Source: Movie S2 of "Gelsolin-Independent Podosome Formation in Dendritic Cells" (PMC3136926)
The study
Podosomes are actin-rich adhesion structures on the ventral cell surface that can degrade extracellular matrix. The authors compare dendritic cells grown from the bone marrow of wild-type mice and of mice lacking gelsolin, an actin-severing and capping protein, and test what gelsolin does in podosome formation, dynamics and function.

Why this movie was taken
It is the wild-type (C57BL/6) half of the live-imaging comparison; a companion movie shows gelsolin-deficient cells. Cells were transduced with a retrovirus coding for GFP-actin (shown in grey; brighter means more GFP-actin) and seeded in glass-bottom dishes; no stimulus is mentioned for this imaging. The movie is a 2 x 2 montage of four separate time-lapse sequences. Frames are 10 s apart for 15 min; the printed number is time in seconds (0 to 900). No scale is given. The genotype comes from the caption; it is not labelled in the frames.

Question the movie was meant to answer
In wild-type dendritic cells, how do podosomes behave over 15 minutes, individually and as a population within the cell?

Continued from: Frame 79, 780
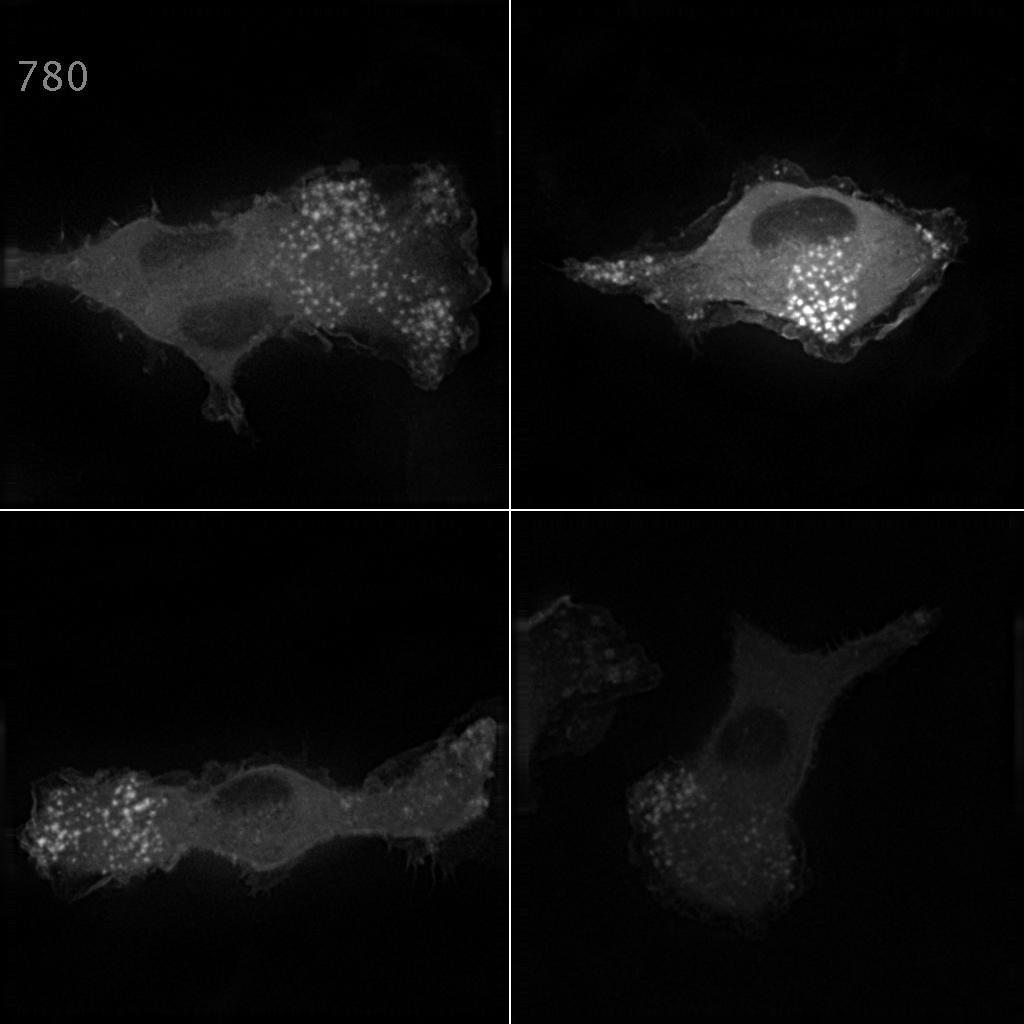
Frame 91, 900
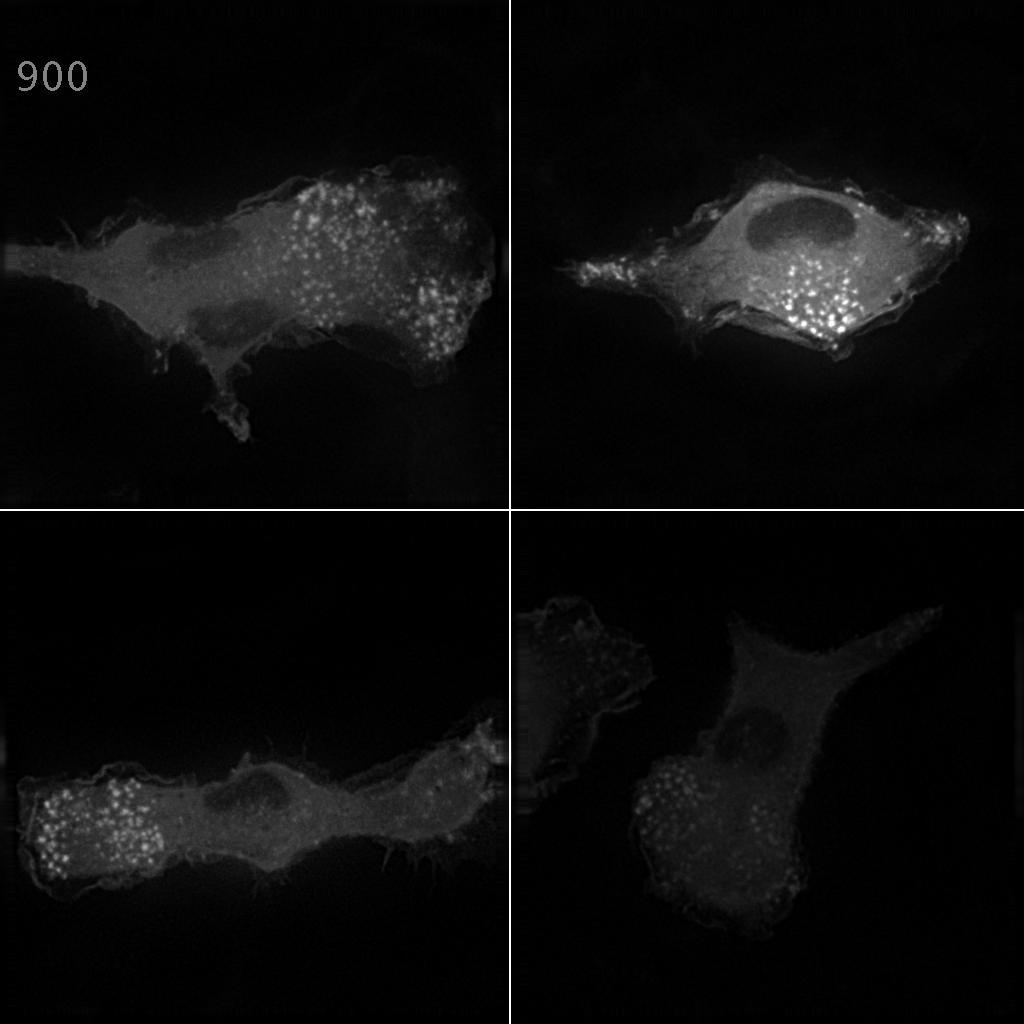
The cells end as they began, with podosomes grouped in favoured districts, but those districts are still being subdivided and rebuilt. The cell that had just divided its cluster keeps the division: by 900 s, a front group and a rear group flank a clear core-poor gap. The broad-lamella cell largely loses its new upper-corner cores by about 840 s, then shows a small row near that edge by 900 s. Its lower-corner group persists and brightens, so new forward sites differ in their stability.

The large-core cell loosens its cluster into smaller, more separate cores as its margin folds into ruffles, probably through local actin loss and redistribution. Its whole cluster now lies nearer the free margin and tail than at the start, having shifted past the nucleus by roughly a third of its own width as far-side cores were lost and new ones added, so even a favoured district creeps. The faintest cell's cores fade between its two flanks.

Over 15 minutes, then, the wild-type populations persist while their members and layout change, consistent with continual assembly and disassembly. On average the fine pattern of cores keeps only about a third of its likeness after 100 s and little after 300 s. Crowding prevents reliable measurement of single-core lifetimes here.

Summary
These wild-type dendritic cells keep their podosomes in favoured districts while changing the number, size and arrangement of actin cores within them. From other work, WASP and Arp2/3 build each core, and severing and depolymerization take it apart. At 0 s, most cores crowd near one cell end or beside the nucleus. The large-core cell gathers some into a compact ring from about 160 to 300 s, separates them by 320 s, reopens a gap near the same site at 400-440 s, then returns to even spacing by 540 s and renewed crowding by 660 s, while the whole cluster creeps toward the free margin. The broad-lamella cell adds a lower-corner group between 200 and 320 s, which briefly separates at 540 s, reconnects and persists to 900 s; a probable macropinosome closes beside it at 580 s. The dense-cluster cell spreads a few cores into its front corner by 320 s and divides its field from about 690 s. The faintest cell shifts its weight from one group to the other by 260 s, then loses and regains contrast locally. Edges ruffle faster, within tens of seconds, probably through separately controlled Arp2/3-driven actin assembly.

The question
Partly answered. As populations, wild-type podosomes persist for 15 minutes in favoured districts but are continually rearranged: they crowd and disperse, form a recurrent ring (160-300 and 400-440 s), occupy a new front corner (320 to 900 s) and divide (690 to 900 s). Local gains and losses occur together in one cell, which fits asynchronous turnover better than global switching. Individually, cores appear, brighten and fade over tens of seconds to minutes: the fine pattern keeps about a third of its likeness after 100 s, and a few isolated cores can be followed for about two minutes. Crowding and saturation of the brightest cores leave the distribution of lifetimes, fusion and fission unresolved. Gelsolin-deficient cells in the companion movie also form and rearrange podosome clusters, and three of them lose their pattern over a similar time (likeness 0.22-0.43 after 100 s, against 0.26-0.33 here), so gelsolin is not obviously needed for either. Four sequences per genotype cannot exclude a modest effect.

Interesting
First, the broad-lamella cell moves both nuclei toward its podosome-rich end by about one nuclear length between 0 and 900 s, while its rear narrows. Podosome-associated adhesion could anchor the front while myosin pulls the nuclei forward. The movement is clear, the mechanism speculative, and two overlapping or fused cells are possible. Membrane and nuclear labels with acute myosin inhibition would test this.

Second, the large-core cell alternates between crowded and spaced cores and opens a ring twice near one site. In other dendritic cells, myosin IIA decorates the filaments linking podosomes (PMC5062568), and core actin oscillates over 5-8 minutes with radial waves (PMC10202956), so a tension- or actin-supply-driven cycle could cause this. I am fairly sure of the pattern, but it is one cell. Imaging myosin IIA with super-resolved cores, then inhibiting contractility, would test it.

Third, core-poor zones open inside established fields, notably in the dense-cluster cell, where the gap becomes clear within about 20 s after a brief, very bright spot at 670-680 s. Microtubule-dependent disassembly, local integrin loss or a disturbance at that spot could clear them. The gap is clear, its cause unknown, and the coincidence is a single case. Imaging vinculin, microtubules and the ventral membrane by TIRF would separate disassembly from movement or membrane lift-off.

